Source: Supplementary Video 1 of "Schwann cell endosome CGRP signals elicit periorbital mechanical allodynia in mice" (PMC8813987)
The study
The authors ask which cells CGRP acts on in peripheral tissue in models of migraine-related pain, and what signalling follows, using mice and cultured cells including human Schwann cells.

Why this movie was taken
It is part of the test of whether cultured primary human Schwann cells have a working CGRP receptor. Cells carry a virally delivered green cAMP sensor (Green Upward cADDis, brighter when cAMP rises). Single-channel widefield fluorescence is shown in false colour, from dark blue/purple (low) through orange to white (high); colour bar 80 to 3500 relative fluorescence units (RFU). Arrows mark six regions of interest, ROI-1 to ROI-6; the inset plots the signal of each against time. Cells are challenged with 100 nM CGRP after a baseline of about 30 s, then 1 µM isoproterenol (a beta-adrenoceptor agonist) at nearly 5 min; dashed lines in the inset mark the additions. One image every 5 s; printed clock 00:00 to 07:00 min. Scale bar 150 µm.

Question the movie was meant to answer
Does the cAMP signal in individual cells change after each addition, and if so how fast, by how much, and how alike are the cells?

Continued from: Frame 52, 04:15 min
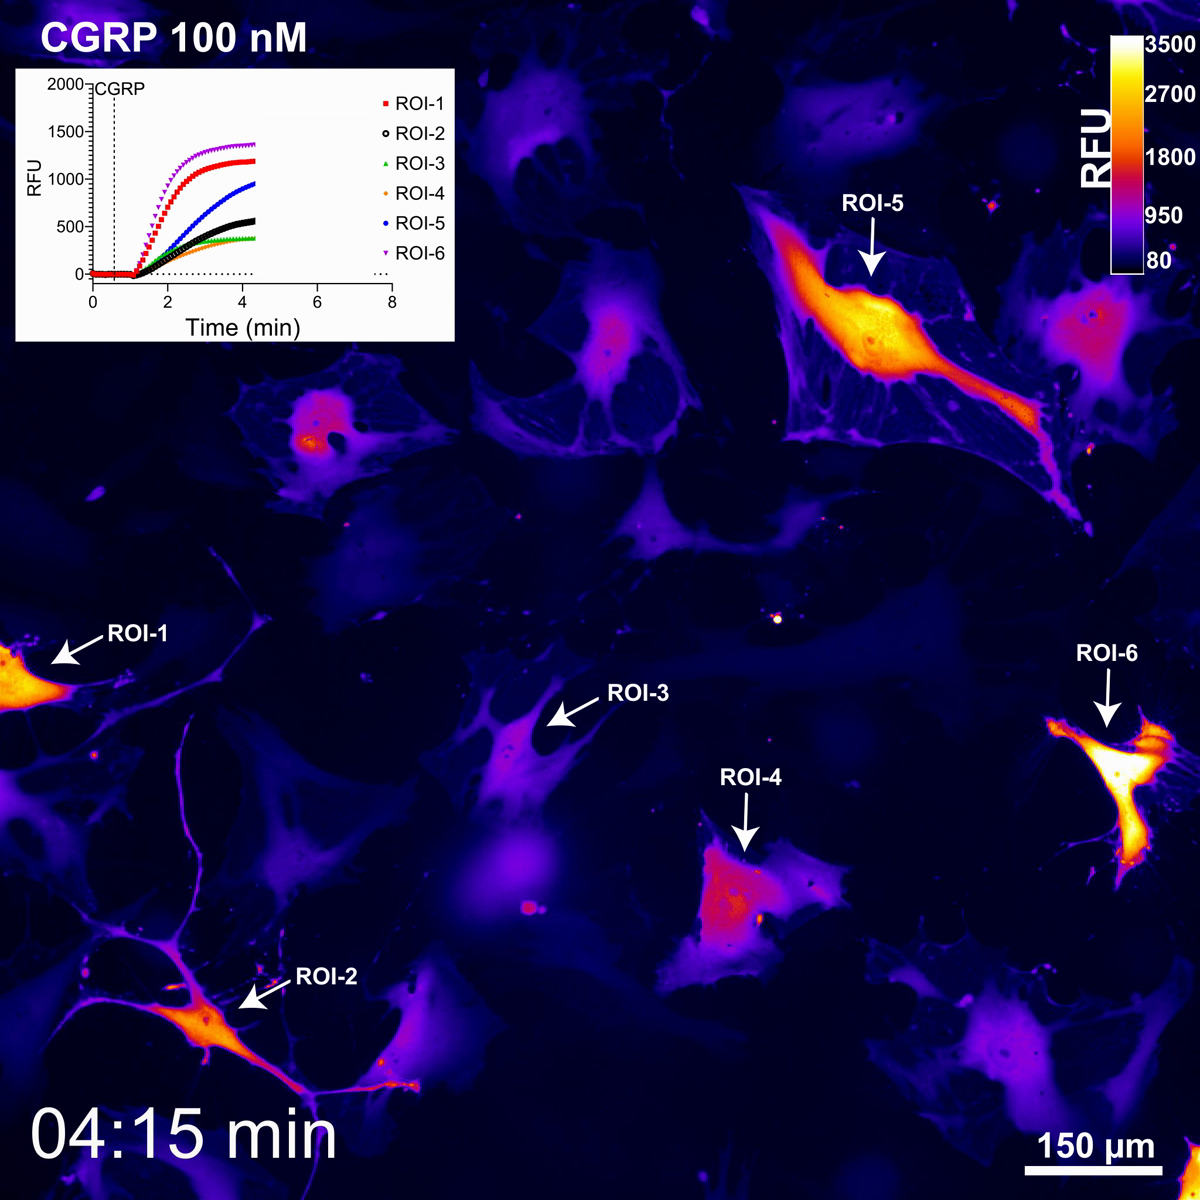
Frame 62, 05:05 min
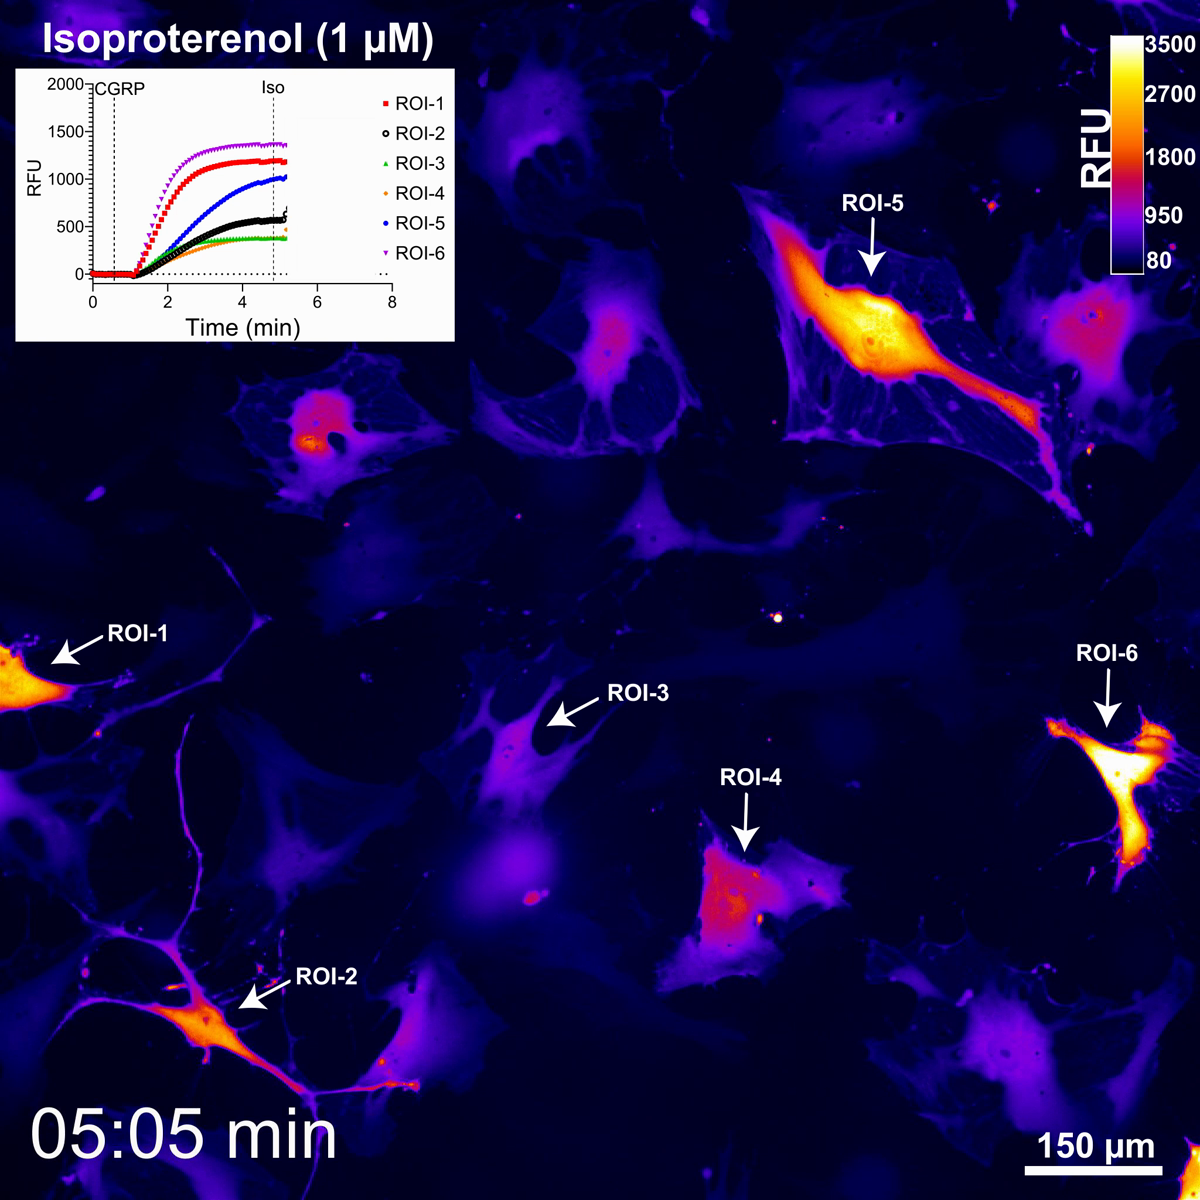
The Schwann cells have reached near-steady cAMP under CGRP, and isoproterenol, added at about 04:50, is only just beginning to act at 05:05. ROI-2 and ROI-4 had almost levelled off, near 570 and 375 RFU. In the 05:05 image ROI-4 and the unmarked cell beside ROI-2 edge up by only 1–3%, and ROI-2 hardly at all; the inset, which runs a few seconds ahead of the clock, already shows both marked cells stepping up, at about 05:10 on its axis. Because both were nearly level, this does not simply continue the CGRP climb. It fits beta-adrenoceptors engaging Gs and adenylyl cyclase.

The lag of 15–20 s is shorter than CGRP's 35 s, but a slight dimming of the field at 05:05 resembles the one just before the CGRP rise, so the difference may lie partly in delivery.

ROI-2 and ROI-4 responded slowly to CGRP, reaching only about twofold, yet still have spare cyclase capacity and sensor range. CGRP receptor number or coupling therefore probably limited their first response.

ROI-1, ROI-3 and ROI-6 remain flat, at about 3.6- to 4-fold: they may have few beta-adrenoceptors, be near sensor saturation, or simply lag. ROI-5, near 1,000 RFU and still creeping up before the addition, shows no clear response. A small dip shared by the traces near 04:30 is probably optical.

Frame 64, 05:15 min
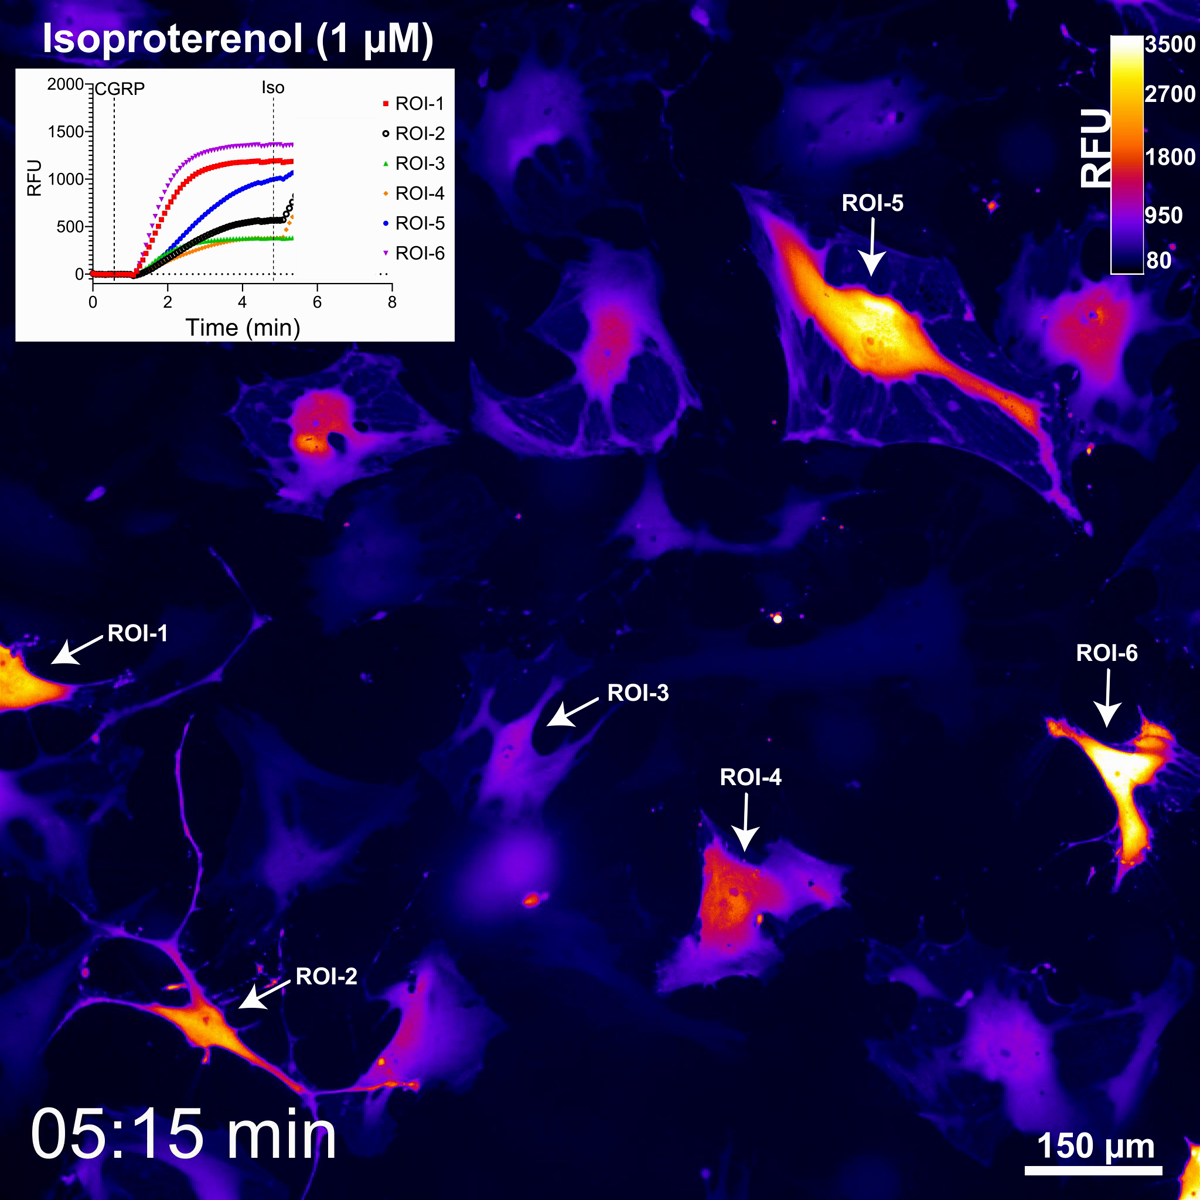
The beta-adrenoceptor response is building fast in the Schwann cells that were slow under CGRP. In just 10 s ROI-2 climbs from about 580 to 700 RFU and ROI-4 from about 390 to 545, more than two and about four times the fastest pace each reached on CGRP. Because each cell carries the same sensor throughout, this speed argues that neither their sensor nor their cyclase limited the first response; sparse or weakly coupled CGRP receptors remain the likelier cause. ROI-4 brightens across its body and thin extension together, with no front resolved.

The response is near-synchronous across the field. The unmarked cell beside ROI-2 has already gained about a third, and the vacuolated cell, its spread neighbour and the cell beside ROI-5 some 10–25%, all starting within about 5 s of ROI-2 and ROI-4. ROI-5 shows a steeper climb to about 1,045 RFU, so it too is probably responding.

ROI-1, ROI-3 and ROI-6, the fast CGRP responders, stay flat some 25 s after the addition, making a simple lag less likely. Few beta-adrenoceptors or a near-saturated sensor both remain possible; ROI-3's low RFU does not exclude saturation, since it already stands at about 3.6-fold its baseline, like ROI-1.

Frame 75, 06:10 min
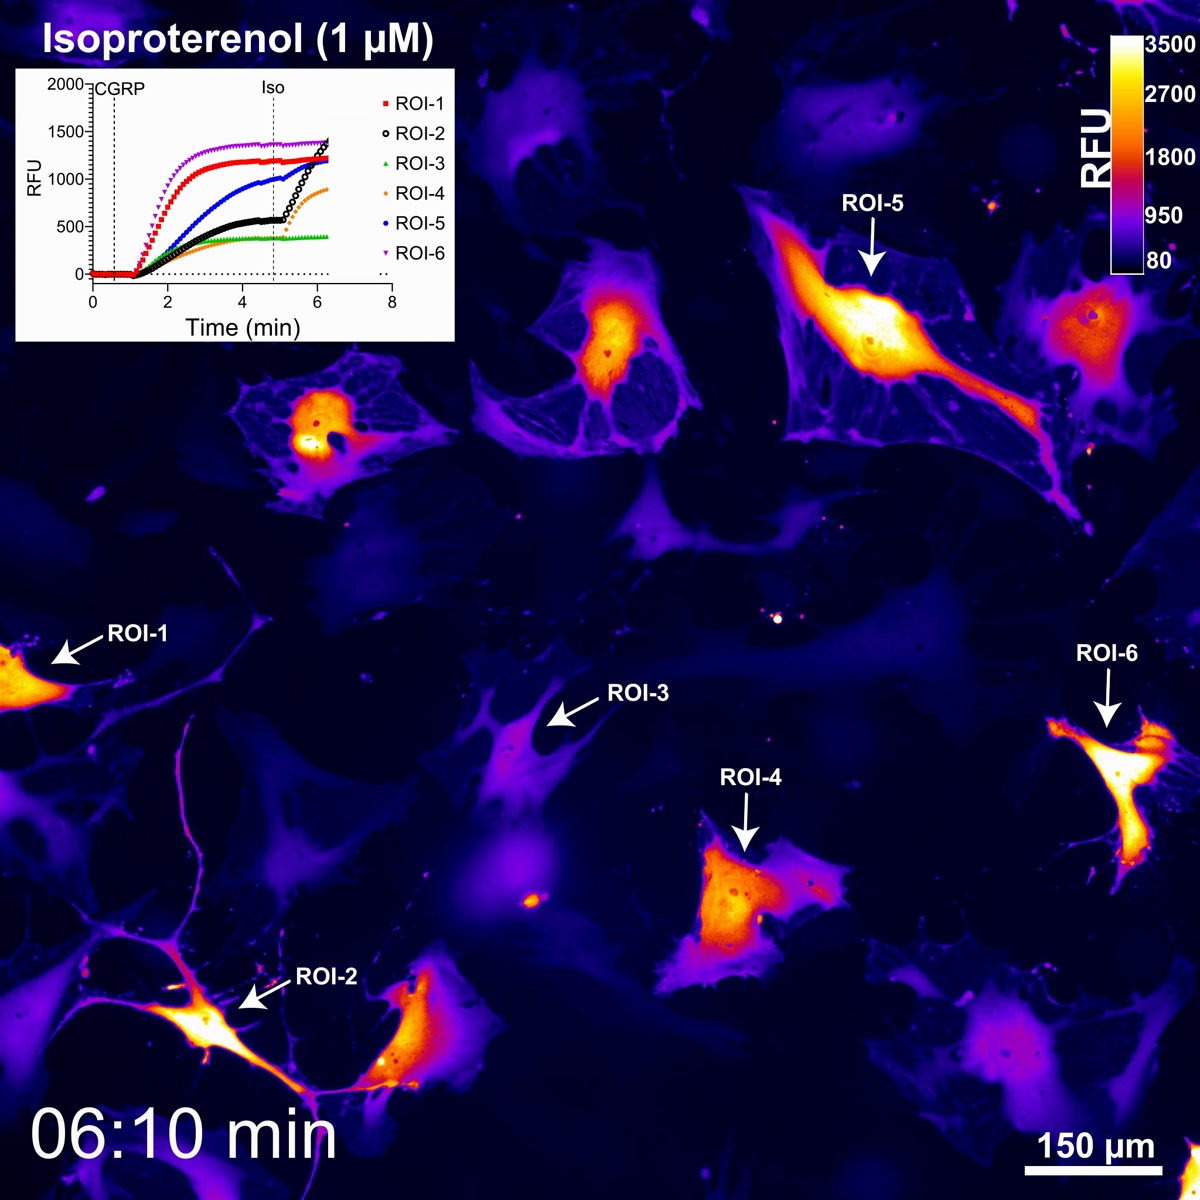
The isoproterenol response is now large in many of these Schwann cells, marked and unmarked, so beta-adrenoceptors coupled to cAMP production appear to be common here. The unmarked cell beside ROI-2, the vacuolated cell and its spread neighbour have each about doubled or more since isoproterenol, while the out-of-focus cell below ROI-3 changes by less than a tenth.

ROI-2 reaches about 1,340 RFU, almost matching ROI-6, and is still climbing. ROI-4 slows near 880, presumably as breakdown catches up or its sensor fills. In both, CGRP alone had produced only about 40% of the present gain, confirming ample spare cyclase and sensor capacity.

ROI-5 slows near 1,170, having gained less than 200 since isoproterenol. ROI-1, ROI-3 and ROI-6 creep up by only about 15 to 30 RFU, a barely detectable rise. Scaled to their own baselines, the strong isoproterenol responders are converging on the 3.5- to 4-fold level that the fast CGRP responders already held. That points to a common ceiling, most simply a nearly full sensor, rather than a lack of beta-adrenoceptors in the fast cells; direct cyclase activation with forskolin would help test it.

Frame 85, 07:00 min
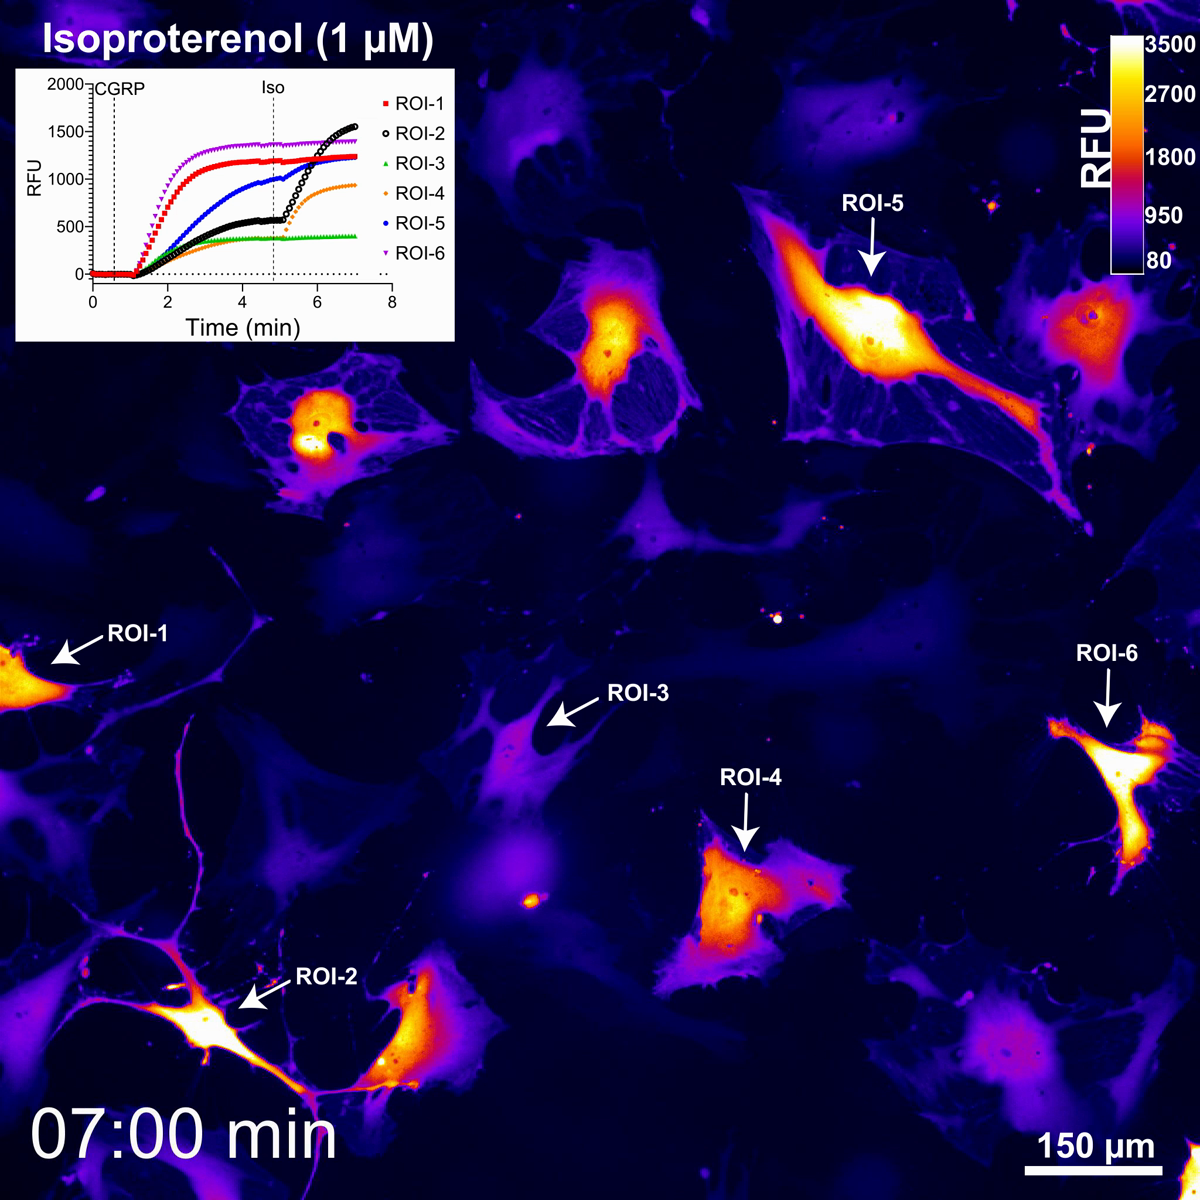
The Schwann cells' cAMP signals are approaching a new plateau under isoproterenol, probably because the sensor is filling, with phosphodiesterase breakdown perhaps also catching up. ROI-2 slows sharply as it rises to about 1,550 RFU; ROI-4 gains only some 60, to about 935, and ROI-5 about as much, to roughly 1,230. ROI-1, ROI-3 and ROI-6 gain 20 RFU or less, and the vacuolated cell and its spread neighbour brighten by less than a tenth.

Despite fourfold differences in RFU, all six marked cells end between about 3.5 and 4.2 times their own baseline. CGRP alone had supplied some 95% of that rise in ROI-1, ROI-3 and ROI-6, about 80% in ROI-5 and about 40% in ROI-2 and ROI-4. Cells that arrive by such different routes at a similar fold change probably share a ceiling set by the sensor, so ROI-2 exceeding ROI-6 in RFU need not mean more cAMP.

No marked cell shows a sustained fall, so desensitisation has not visibly outweighed synthesis within about two minutes of isoproterenol, although a full sensor could hide a decline.

All six cells thus respond to CGRP after a similar lag but with different rates and sizes, supporting functional, Gs-coupled CGRP-sensitive receptors. Naming CLR/RAMP1 still needs an antagonist, and excluding delayed handling effects needs vehicle controls.

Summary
These human Schwann cells turn extracellular signals into cAMP. Agonist-bound receptors probably act through Gs and adenylyl cyclase, phosphodiesterases oppose them, and cADDis reports the net result. cAMP was steady until CGRP was added at about 00:35 and began rising at about 01:10. ROI-6, ROI-1 and ROI-3 rose fast and were near plateau by 03:20–04:15, at about 3.6- to 4-fold their own baselines. ROI-5, ROI-2 and ROI-4 accumulated more slowly; ROI-2 and ROI-4 nearly levelled off at only about twofold, while ROI-5 was still creeping up. No marked cell showed a sustained decline.

Isoproterenol, added at about 04:50, drove a second rise within 15–20 s, near-synchronous across the field and largest in ROI-2, ROI-4 and several unmarked cells, while the fast CGRP responders gained little. By 07:00 most traces were flattening and all six marked cells stood at about 3.5- to 4.2-fold. The shared end point suggests a sensor ceiling, so the fast cells' plateaus may understate their cAMP and hide a modest fall. ROI-2 and ROI-4 plateaued well below it under CGRP, so there synthesis probably did balance breakdown, and their CGRP receptor number or coupling probably limited the first response.

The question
The movie answers the descriptive question clearly for these six cells. All respond to CGRP about 35 s after the marked addition (01:40), reaching gains of roughly 370 to 1,370 RFU just before isoproterenol. Time to half of that gain, counted from onset, is about 30–45 s in ROI-6, ROI-1 and ROI-3 and about 70–85 s in ROI-4, ROI-2 and ROI-5. Isoproterenol adds about 980 RFU in ROI-2, 560 in ROI-4, just over 200 in ROI-5 and at most about 50 in the others (05:15, 07:00). Onset is alike; rate and size are not. Small field-wide dimmings just before each rise (01:05, 05:05) may mark fluid arrival, so the lags are upper limits on signalling delay.

It answers only partly whether the CGRP receptor is functional: RFU is not cAMP concentration, RFU gains also scale with sensor content, and there is no antagonist, vehicle or saturating control here.

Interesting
1. Some unmarked cells, notably the one beside ROI-2, respond weakly to CGRP, rising about a third, but reach about fourfold with isoproterenol. They may have few CGRP receptors, or not be Schwann cells. The difference is clear; its cause is a guess. Staining the same cells for CLR, RAMP1 and S100 or SOX10 would test it.

2. The fastest CGRP responders gain least from isoproterenol, even dim ROI-3, and cells converge on a similar fold change. This favours sensor saturation, though a cyclase limit, few beta-adrenoceptors or cross-desensitisation could contribute. I am fairly confident of the pattern, with only six marked cells and several unmarked ones. Reversing the order of addition, lowering the CGRP dose and ending with forskolin plus a phosphodiesterase inhibitor would separate these.

3. cAMP stays high for over four minutes in CGRP's presumed presence. In other cells, internalised CLR/RAMP1 continues signalling from endosomes. In the same study's uptake movie, labelled CGRP becomes clearly visible as spots inside a Schwann cell only about 8–11 minutes after addition, later than this whole recording, and stays absent in the cell treated with the endocytosis inhibitor PS2. Receptors still at the surface are therefore enough to explain this early plateau, although smaller, earlier uptake cannot be excluded. CGRP washout, endocytosis inhibitors and membrane-permeant versus impermeant antagonists would test what sustains cAMP later.

